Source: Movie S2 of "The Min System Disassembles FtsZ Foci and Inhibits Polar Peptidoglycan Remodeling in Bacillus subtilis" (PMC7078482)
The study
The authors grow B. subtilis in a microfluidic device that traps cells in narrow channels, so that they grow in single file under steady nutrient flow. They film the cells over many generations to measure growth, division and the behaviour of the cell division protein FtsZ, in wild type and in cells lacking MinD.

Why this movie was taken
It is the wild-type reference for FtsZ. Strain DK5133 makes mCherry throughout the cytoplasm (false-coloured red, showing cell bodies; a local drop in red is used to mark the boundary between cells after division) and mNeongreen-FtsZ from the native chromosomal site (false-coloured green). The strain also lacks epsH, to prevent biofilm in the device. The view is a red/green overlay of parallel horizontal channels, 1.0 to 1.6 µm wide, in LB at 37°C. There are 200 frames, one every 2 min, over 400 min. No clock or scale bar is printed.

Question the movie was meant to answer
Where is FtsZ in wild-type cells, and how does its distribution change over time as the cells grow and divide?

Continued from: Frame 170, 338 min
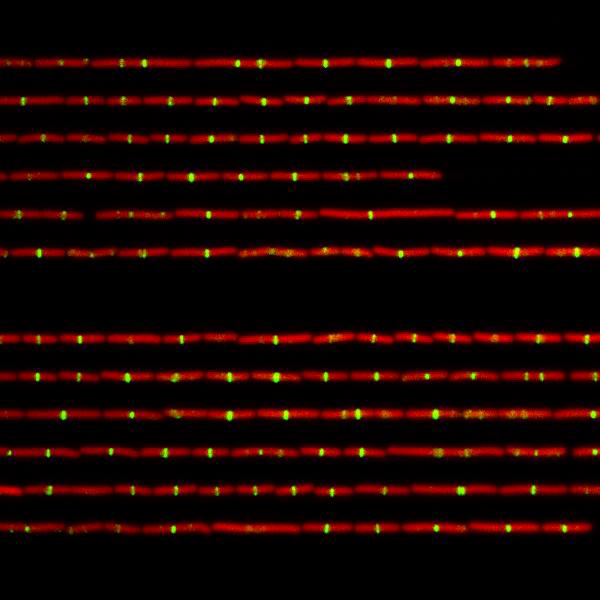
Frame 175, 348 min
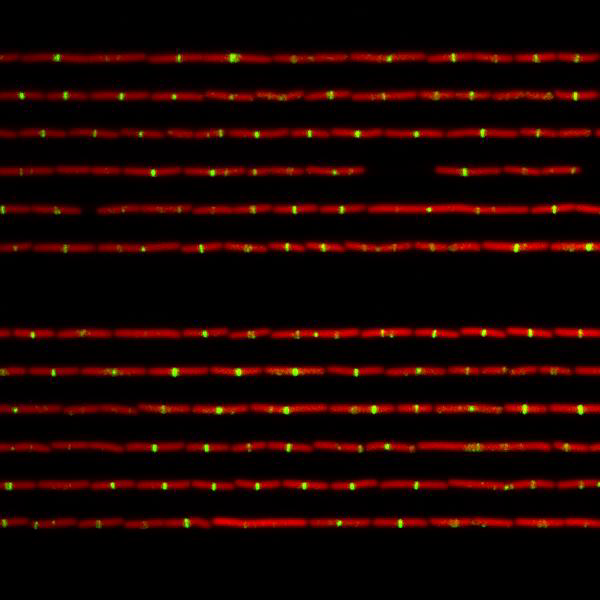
The cells continue their handover, with old rings collapsing faster than new ones form. In the eighth channel, two neighbours lose compact foci between 340 and 342 min, and by 348 min their scattered FtsZ has gathered into weak bands. A sixth-channel cell disperses its focus in the same interval and its neighbour follows about 4 min later, while adjacent bright rings persist. Seventh-channel daughters, several patchy at 338 min, now mostly hold compact midcell rings.

The eleventh-channel double band persists to at least 344 min, then gives way to small spots and a patch to one side. It probably constricted and released FtsZ, though constriction itself is not resolved. The long fifth-channel cell keeps a shrinking focus and gains weak FtsZ on its longer side, so it is probably a late divider with one leading daughter site.

A ring-less, mCherry-bright twelfth-channel cell elongates little, fitting slowed dilution. The fourth-channel gap opens as intact cells slide apart, so a gap by itself does not show lysis.

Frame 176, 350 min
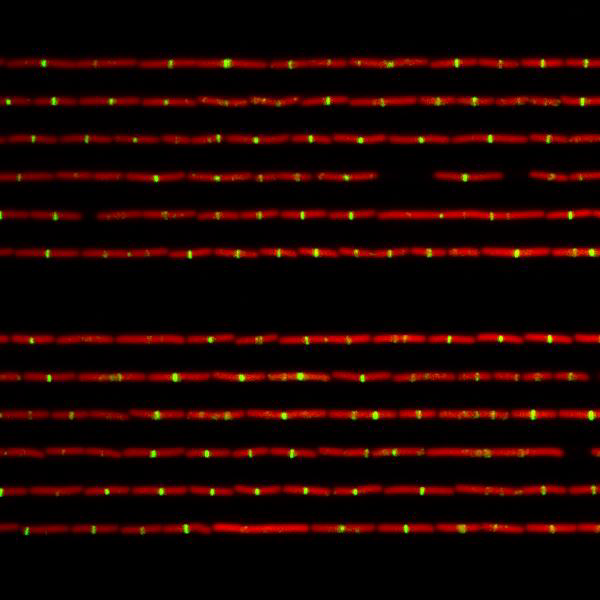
The cells mostly collapse old rings in this interval, again within a single 2-min step. Two ninth-channel cells and one in the eighth lose their compact foci, and FtsZ scatters into patches on either side, as expected if septal filaments depolymerise and subunits rebind at new sites.

Rebuilding remains uneven between sisters. In the sixth channel, an mCherry dip now separates a daughter with a tightening midcell band from a sister holding only diffuse FtsZ. Its neighbour loses most of a middle patch while one flanking band sharpens.

The long fifth-channel cell fits the late-divider reading better: its old focus shrinks further as the leading band on its longer side sharpens, though mCherry stays unbroken. In the seventh channel, a bright band with a small companion becomes two near-equal close-set bands around midcell, so subunits probably exchange between neighbouring filaments before they coalesce.

The bright twelfth-channel cell still has no sharp ring.

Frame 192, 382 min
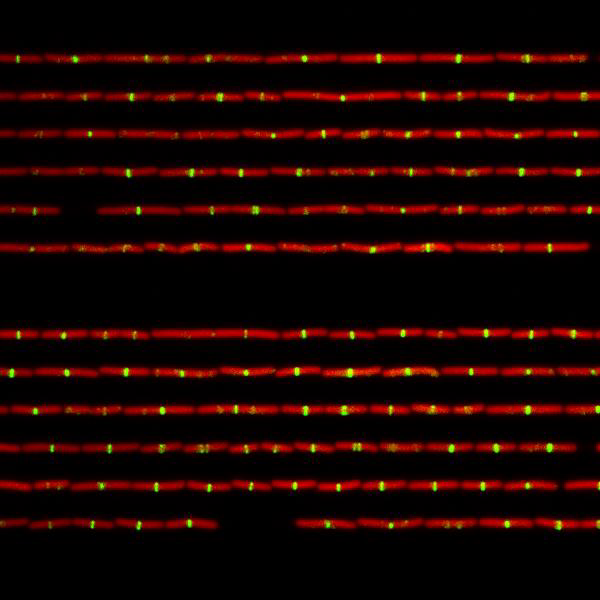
One stalled cell now lyses, while its neighbours keep cycling. The ring-less, mCherry-bright cell in the twelfth channel elongates only slightly and is intact at 374 min. By 376 min, one 2-min step later, its cytoplasmic mCherry has vanished, leaving faint FtsZ patches in a cell-length space that is empty by 378 min. Soluble protein probably escaped through a failed envelope while some FtsZ stayed with membrane remnants; wall failure or prophage induction could be the cause. It repeats the abrupt losses at 280–308 min, two of them in this channel. In the tenth channel, another bright, long cell with only diffuse FtsZ disappears between 378 and 380 min, probably also by lysis, though part of it lay out of view.

High FtsZ does not prevent recycling. An eighth-channel cell scatters its bright focus along its length at 356–360 min, then forms two strong daughter rings by 366 min.

The long fifth-channel cell divides by about 360 min, confirming a late divider. One daughter has sharp FtsZ bands; its sister keeps only weak patches for at least ten minutes, another strongly uneven split.

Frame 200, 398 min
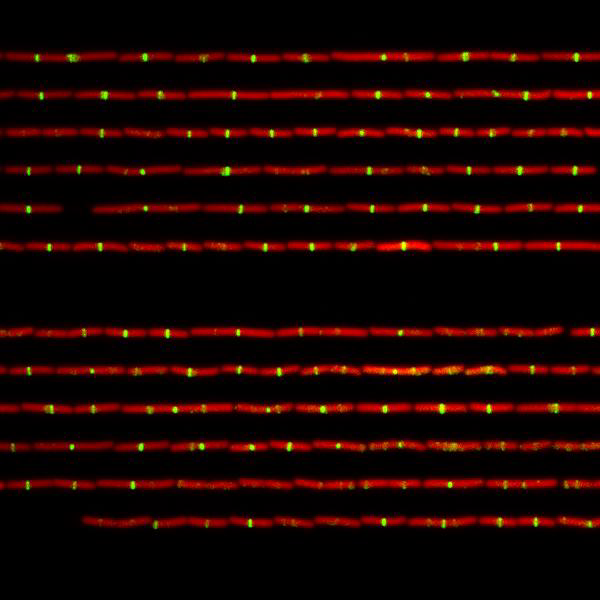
The cells finish with another round of ring collapse that neighbours largely share. In the eleventh channel many midcell rings persist to 392 min, then scatter into faint patches by 396–398 min; several tenth- and seventh-channel rings do the same.

An FtsZ-bright eighth-channel cell disperses its focus at 384 min, favours one daughter site by 388 min, and shows an mCherry dip by 392 min. Its bright neighbour keeps a ring until about 392 min, then shrinks it to a dot with FtsZ beside it. High FtsZ thus still recycles in both.

Condensation is less reliable than collapse. A broad patch in the tenth channel stays diffuse throughout, while a sixth-channel cell builds one strong off-centre ring but leaves its other site weak, with mCherry unbroken. The leading site probably captures most subunits.

In the twelfth channel, cells slide together and close the gap left by lysis. Others vanish from the row's end by 388 min, whether expelled or lysed is unclear.

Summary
*B. subtilis* cells repeatedly build an FtsZ ring at midcell, then take it apart and assemble rings at both future daughter midcells. At 0 min most cells carry one compact band, while others hold patches or paired bands. Late in the cycle the band shrinks to a focus, probably a constricting septum, and often disperses within 2 min. Daughter bands gather within a few minutes of that loss, sometimes before it (2–6, 12–16 and 94–106 min). The local mCherry dip reaches 20% typically about 6 min after ring loss and its full depth near 14 min. One ring loss follows the next after about 30 min (typically 24–40). Neighbours often share a stage (fourth channel, 20–32 min; sixth, 66–106), while channels drift out of phase. Elongation slows, its doubling time lengthening from about 30 to 37 min, and cells become about a fifth shorter, as expected with slower growth. Handover continues to 398 min, although some cells stall and at least four lyse. From other work, treadmilling filaments form the ring and Min helps disassemble finished division machinery [PMC8079713, PMC2844427]; neither was imaged here.

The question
The movie answers this clearly for location and timing, and only partly for mechanism. Wild-type FtsZ sits mainly in one midcell ring and is mostly absent from new poles (0, 18 min). As cells elongate, the ring stays, shrinks to a focus and is lost, and FtsZ reappears at daughter midcells (second channel, 0–6 min; fifth, 12–16 min; fourth, 94–106 min). In the companion minD movie, paired bands instead persist beside completed boundaries, so Min supports clearance there. Reuse of old subunits is likely, but new synthesis contributes too [PMC7858058]. mCherry dips date septum closure only roughly: a later study of this strain describes rings briefly persisting at the pole after cytokinesis [PMC7858058].

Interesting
1. Sister sites often fill unequally. The typical lag is about 4–6 min, but roughly one pair in eight differs by ten minutes or more. One starved sister elongated without a mature ring (104–162 min). The leading site may capture subunits first; the lag is well supported, its cause is not. Photoconvertible FtsZ with chromosome labelling could separate subunit competition from delayed nucleoid clearance.

2. Wild-type poles can hold FtsZ transiently (12–28, 34–50 min), usually at the pole away from the closing septum. One polar ring lasted about 25 min, shrank and vanished without a visible minicell, and midcell FtsZ firmed up only then (158–184 min). Min may limit productive rings without excluding all filaments, and poles may compete with midcell. I am fairly sure of the events, not of the cause. Faster imaging with labelled MinD and a membrane dye would test it.

3. Some mCherry-bright cells with weak or scattered FtsZ abruptly lost all mCherry in place (282, 292, 308 and 376 min), two of them sisters; FtsZ remnants briefly outlasted two. Lysis is nearly certain, its cause unknown: stress, prophage induction or wall failure. Viability dye, stress reporters and a prophage-cured strain could distinguish these.

